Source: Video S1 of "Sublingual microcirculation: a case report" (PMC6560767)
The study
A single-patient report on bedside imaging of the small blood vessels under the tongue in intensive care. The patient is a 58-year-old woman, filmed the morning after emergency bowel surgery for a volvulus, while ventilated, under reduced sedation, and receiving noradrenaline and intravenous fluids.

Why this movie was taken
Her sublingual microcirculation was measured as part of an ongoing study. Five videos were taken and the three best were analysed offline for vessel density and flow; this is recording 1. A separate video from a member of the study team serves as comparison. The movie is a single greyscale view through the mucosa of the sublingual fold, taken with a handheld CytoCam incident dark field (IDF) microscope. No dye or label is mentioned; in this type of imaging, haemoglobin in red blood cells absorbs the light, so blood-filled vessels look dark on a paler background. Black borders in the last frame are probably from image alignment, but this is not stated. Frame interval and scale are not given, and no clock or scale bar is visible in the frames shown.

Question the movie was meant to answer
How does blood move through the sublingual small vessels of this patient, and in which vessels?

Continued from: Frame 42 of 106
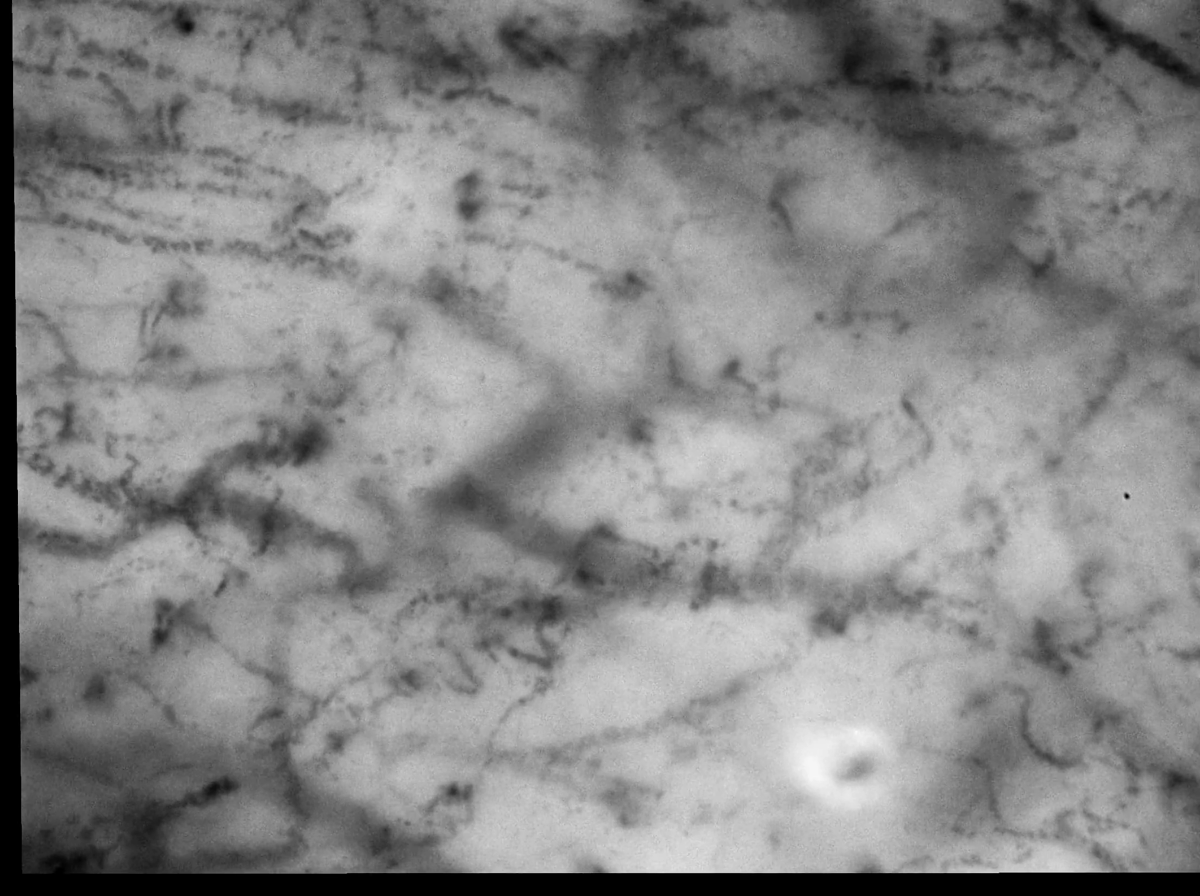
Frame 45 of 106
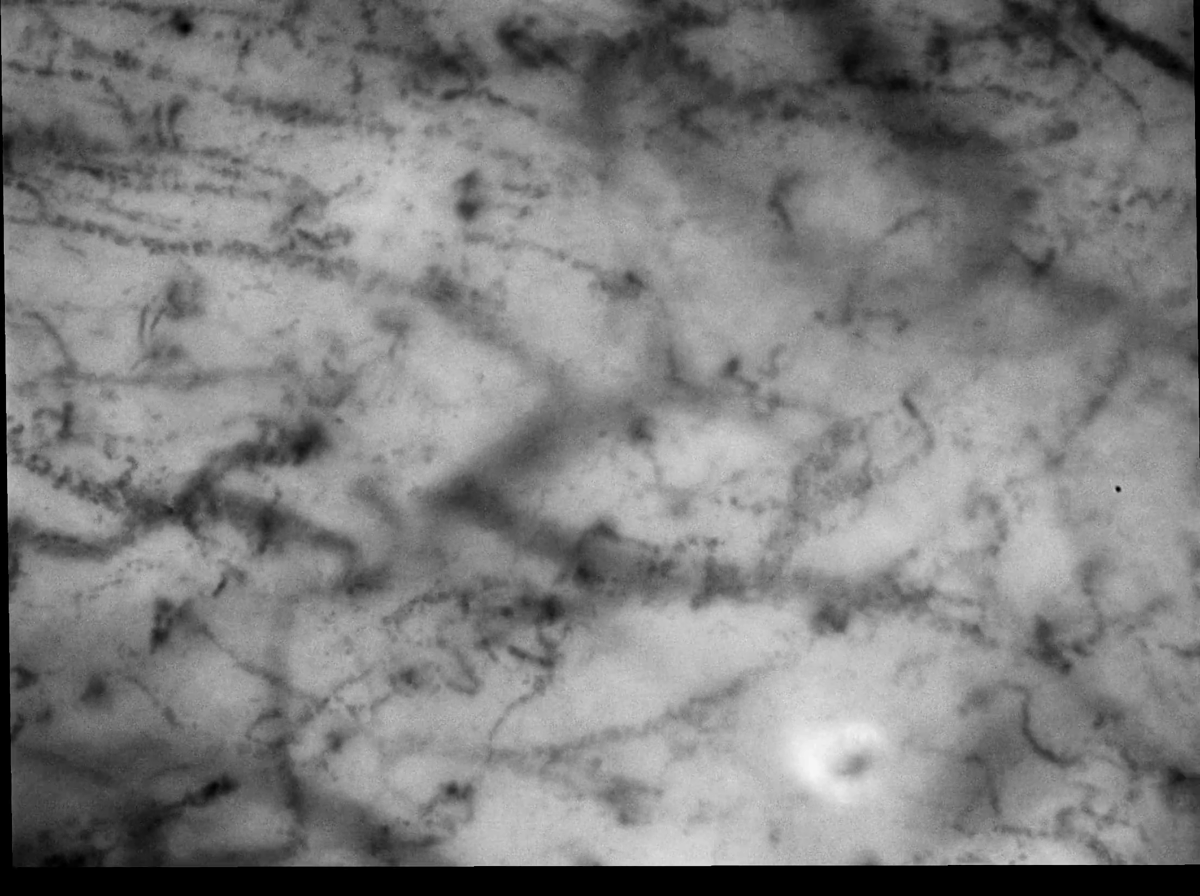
Red cells in the central trunk come to rest after their forward lurch: the grain beyond its crossing loop advances only slightly more and then holds its pattern. Stop-and-go movement of this kind shows how little driving pressure acts along the trunk, or that something outside it, such as the probe, is setting the movement.

The coarse-grained branch creeps by a fraction of a cell width at most, and the long beaded vessel shows no clear net travel, its runs of clumps and breaks staying in place. Very slow or halted cells fit this, as would a winding vessel whose bends look like beads.

Flow has not stopped generally. The looped capillary still moves its cells by about one cell width per frame, the winding capillary by somewhat less, and the short, broad vessel keeps carrying cells away from the fork. Part of the grain difference elsewhere comes from contrast falling across the whole mucosa. Neither recruitment nor a change in arteriolar tone is evident.

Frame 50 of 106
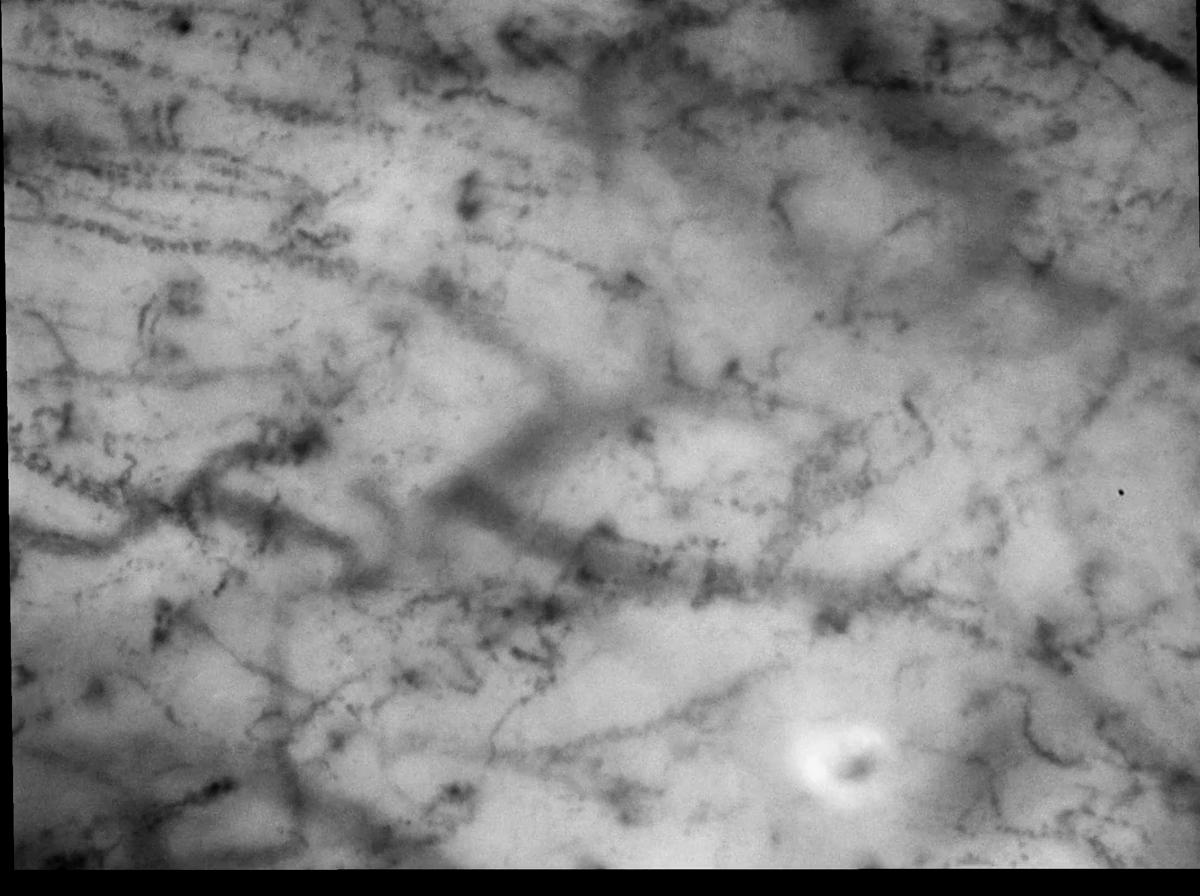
Red cells move in some vessels and stand nearly still in others over these five frame steps. The coarse-grained branch keeps its scalloped row of clumps in place, and the trunk beyond its crossing loop holds its grain as well. Since those same clumps slid along the branch earlier, the scallops are better read as aggregated or closely packed cells that have halted than as a coiled vessel.

The short, broad vessel meanwhile carries cells about two cell widths farther from the fork, with grain in the fork's lower limb still moving toward the junction, and the looped, winding and polygonal capillaries keep streaming. Their outlines hardly alter because cells and plasma gaps replace one another along the same path.

In the hooked tuft the limbs change in density as cells and gaps pass. The long beaded vessel holds its form. Persistent halting in slow vessels beside continuous flow in a few capillaries is an uneven perfusion pattern, with no sign of altered arteriolar tone.

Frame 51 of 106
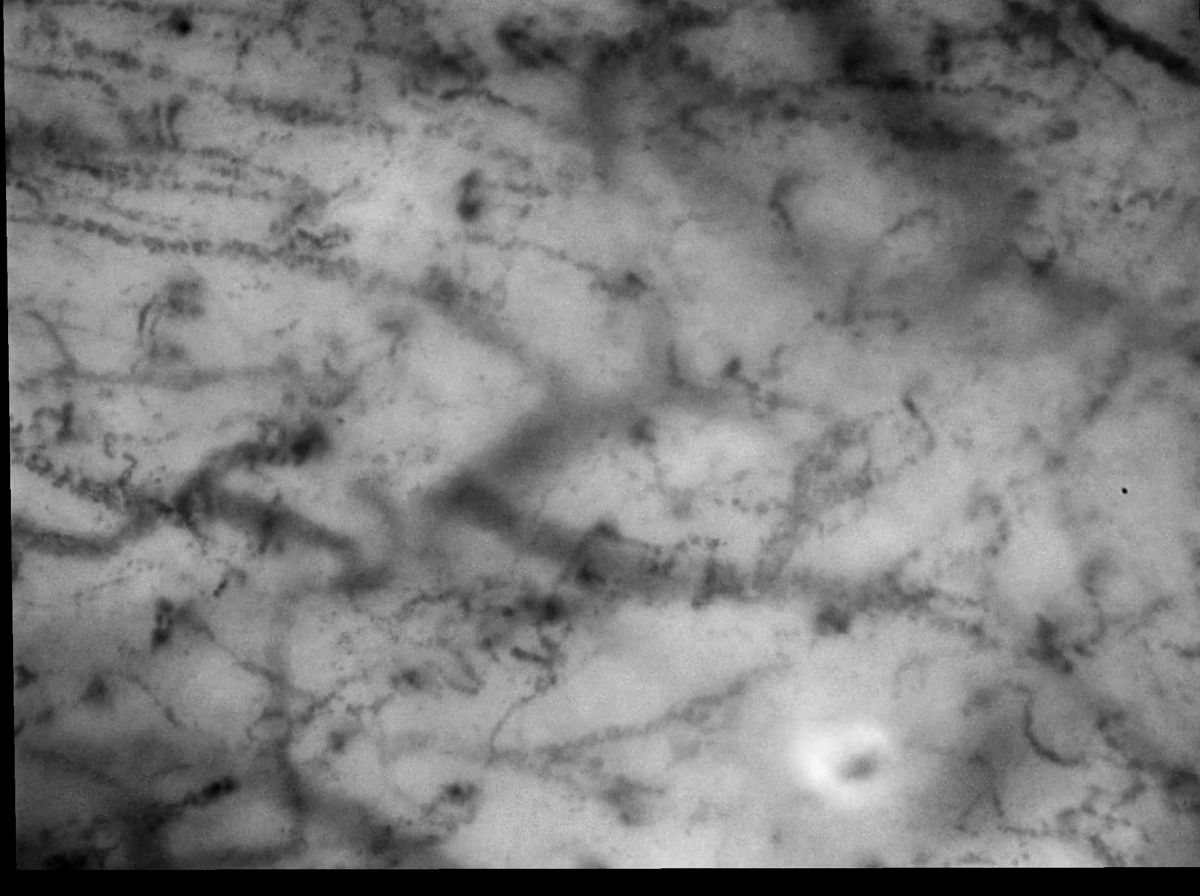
Red cells advance in the fast capillaries even over this single frame step: by about one cell width in the looped capillary, and by rather more than half a cell width in the winding and polygonal ones. The short, broad vessel beside the coarse-grained branch continues its slower movement away from the fork.

The clumps in the coarse-grained branch, the runs of cells in the long beaded vessel, the interrupted columns in the finer parallel capillaries above it and the grain in the trunk all keep their places. One frame step is too short to show slow travel, but the branch and trunk have now held their patterns over many frames. Cells there are probably halted or nearly so, with plasma left between them. In the parallel capillaries, where no travel has appeared so far, winding vessels remain an alternative.

Nothing shows a capillary opening or closing, or a change in arteriolar tone.

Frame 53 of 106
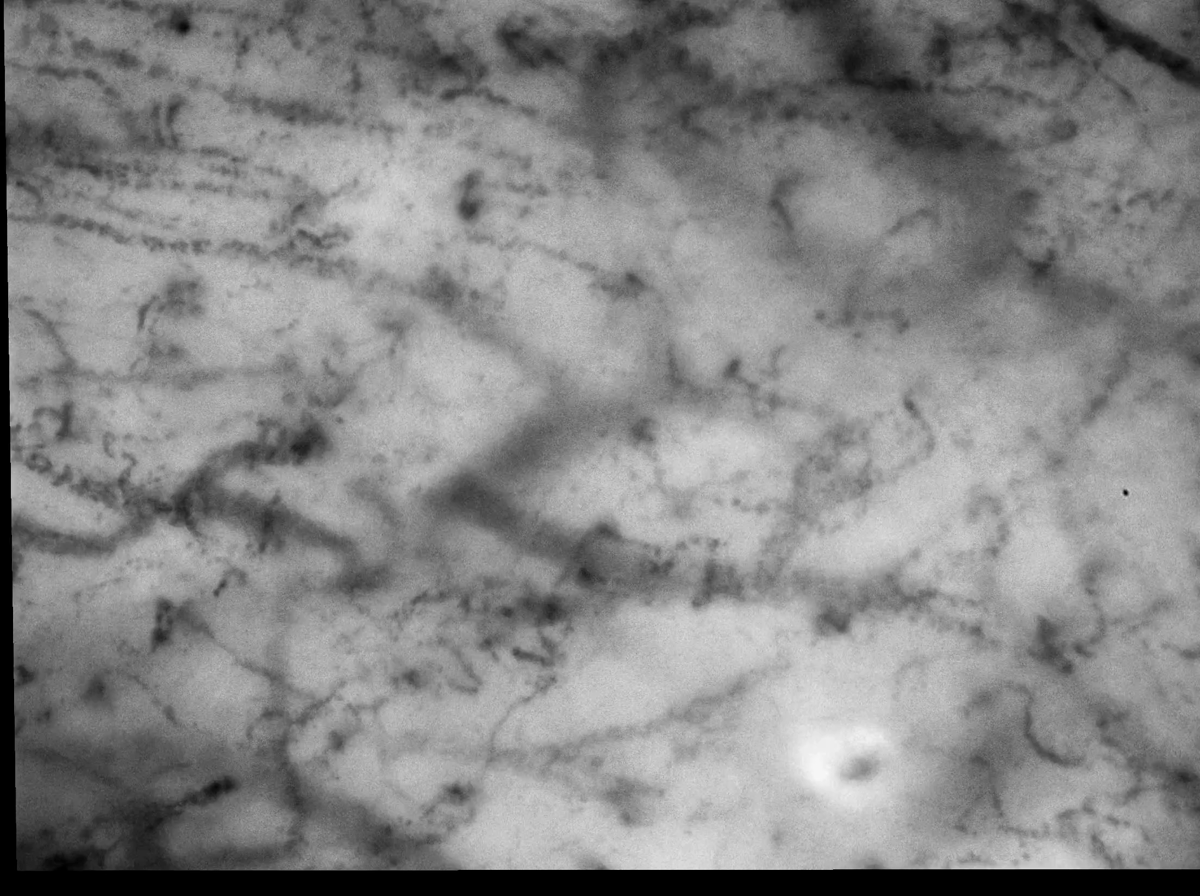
Red cells keep passing through capillaries whose outlines look constant. The looped capillary moves its cells by about one cell width per frame and the winding capillary by somewhat less. The small ring-shaped capillary beside the venule-like junction below the fork also changes grain along its path, so it probably carries moving cells too. A steady curled outline here therefore does not mean stalled cells.

The scalloped pattern in the coarse-grained branch is different: its clumps keep their places over these two frame steps, as do the paired columns in the tuft below it and the runs in the long beaded vessel. Having slid along the branch earlier, the scallops are probably packed or aggregated red cells now nearly halted. Just above the branch, hooked and winding capillaries hold steady columns, and whether those move cannot be told.

Small differences in grain elsewhere come with image noise and slight contrast changes. The trunk's grain is also at rest.

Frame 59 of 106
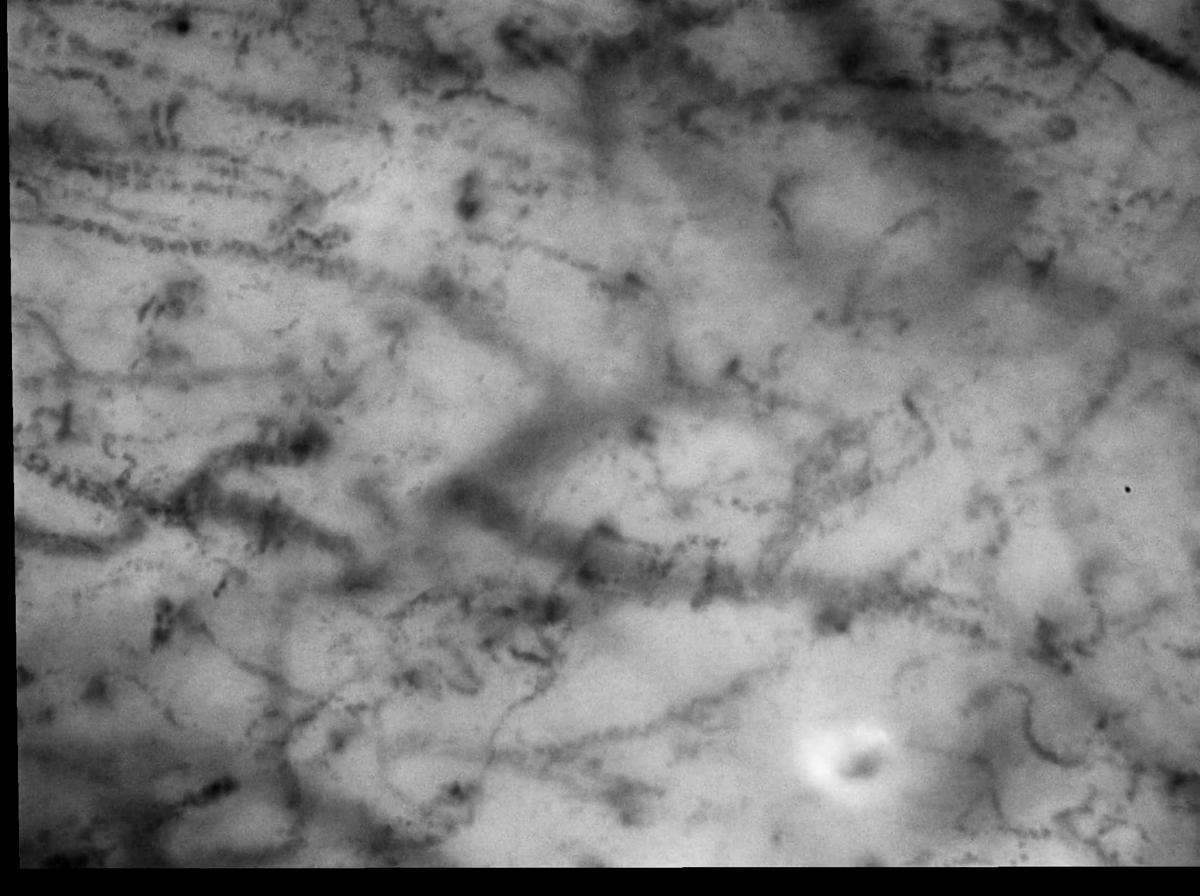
Red cells in the coarse-grained branch resume a very slow creep away from the fork, about a third of a cell width over these six frame steps. At the far end of the branch, a few clumps now resolve as small rings with pale centres. The clumps here reached this stretch by sliding along the vessel, so the rings are more likely aggregated red cells around plasma, or perhaps around a white cell, than fixed curls of a capillary; no marker distinguishes these contents.

The short, broad vessel keeps carrying cells away from the fork, about one cell width in this interval, with paler, cell-poor stretches between darker ones. In the hooked tuft another plasma gap climbs the outer limb, and a gap descends the inner limb. Cells thus go up one side and down the other, as in a perfused capillary loop.

The fork's upper limb carries small cross-bars near its dark end, probably superficial capillaries over a deeper venule. The trunk and the long beaded vessel do not move. Nothing suggests recruitment, closure or altered arteriolar tone.

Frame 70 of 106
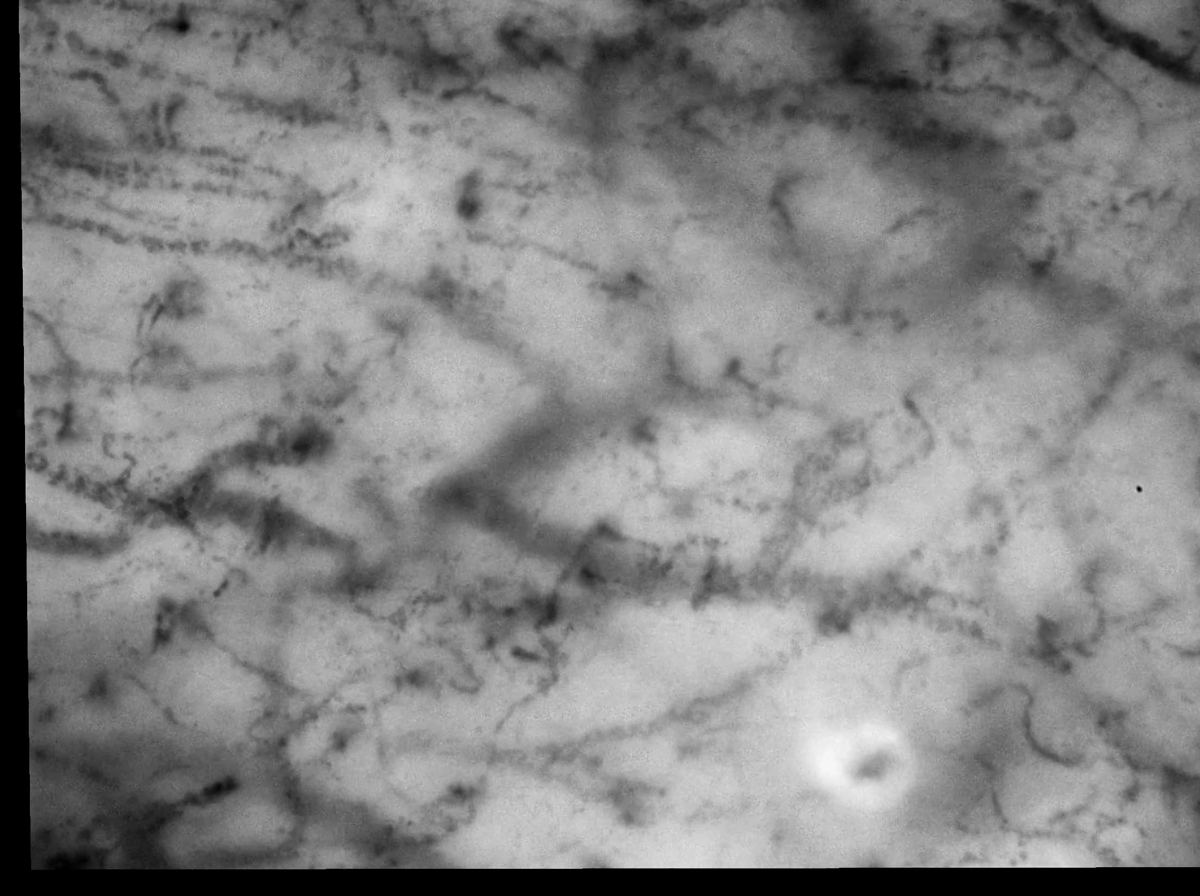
Red cells keep creeping in the coarse-grained branch, by roughly a third of a cell width away from the fork over eleven frame steps, and the rings move with the rest. In the short, broad vessel beside it, about three cell widths of travel carry a paler stretch away from the fork, with the rear of the darker column retreating ahead of it. The central trunk does the opposite of its earlier advance: its grain slips back toward the crossing loop, perhaps by half a cell width, while the mucosa shifts the other way under the probe.

In the hooked tuft the plasma gap reaches the top of the outer limb and cells refill the limb behind it. The lower end of the thin winding capillary is harder to trace because a paler run is streaming through it; its cells still pass at nearly a cell width per frame, so it has not closed. A fine curved column below the hooked tuft is clearer than before, which fits cells having entered a narrow capillary, although sharper focus could help. The long beaded vessel keeps its breaks, with no sign of altered arteriolar tone.

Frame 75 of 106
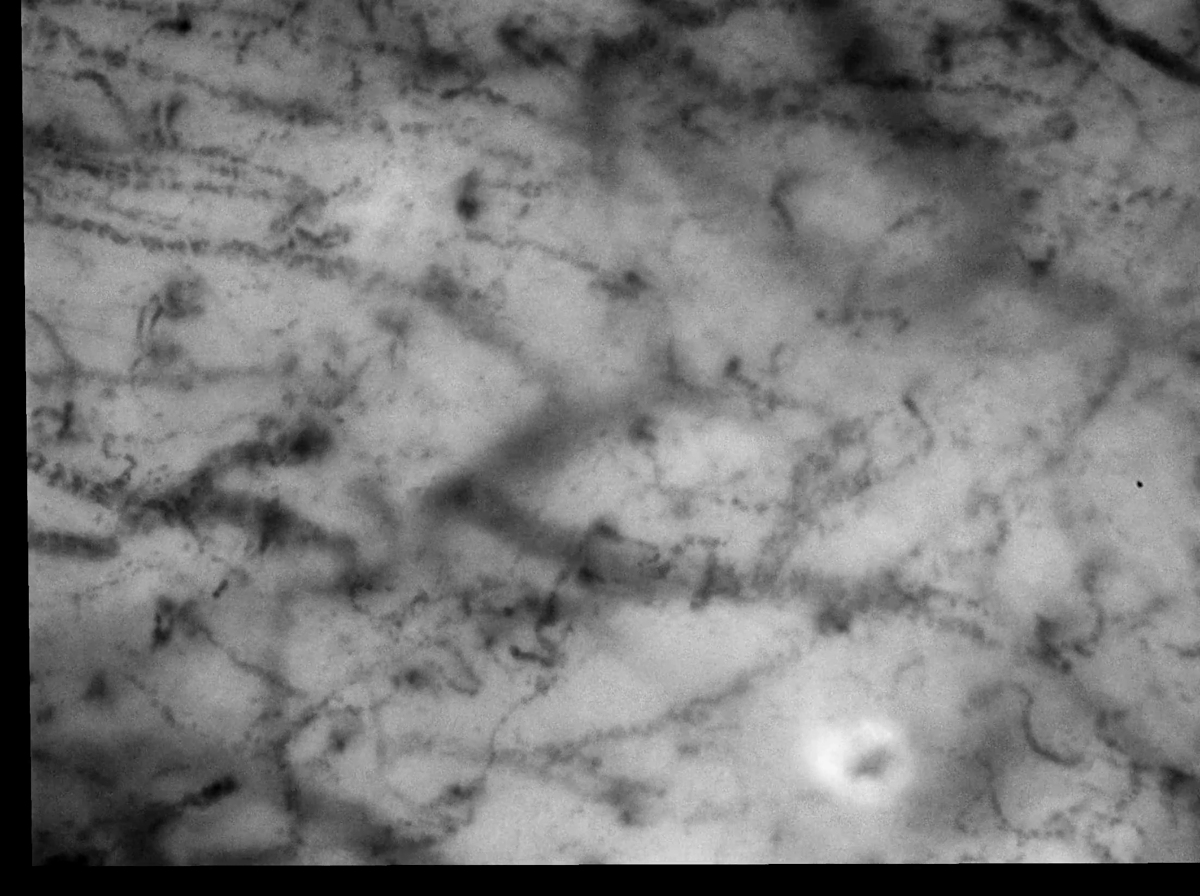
Red cells in the short, broad vessel beside the coarse-grained branch move on away from the fork, and the tail of their column now pulls clear of the bend. Its tapered end is lost and a blunt end remains farther from the junction, with a pale, cell-poor stretch behind it. This is the trailing edge of a moving column, travelling the way cells in this vessel have gone since the start, so the vessel is not closing. Fresh cells from the fork are beginning to appear near the junction beyond the gap. Intermittent delivery of cells at the fork would explain it.

The coarse-grained branch creeps the same way by about half a cell width. The thin winding capillary can again be traced through its lower end as denser runs of cells stream along it, so the earlier fading was a passing gap. The trunk's grain is nearly at rest, and the long beaded vessel keeps its breaks. Cell distribution is therefore changing locally, vessel by vessel, rather than through a general change in arteriolar tone.

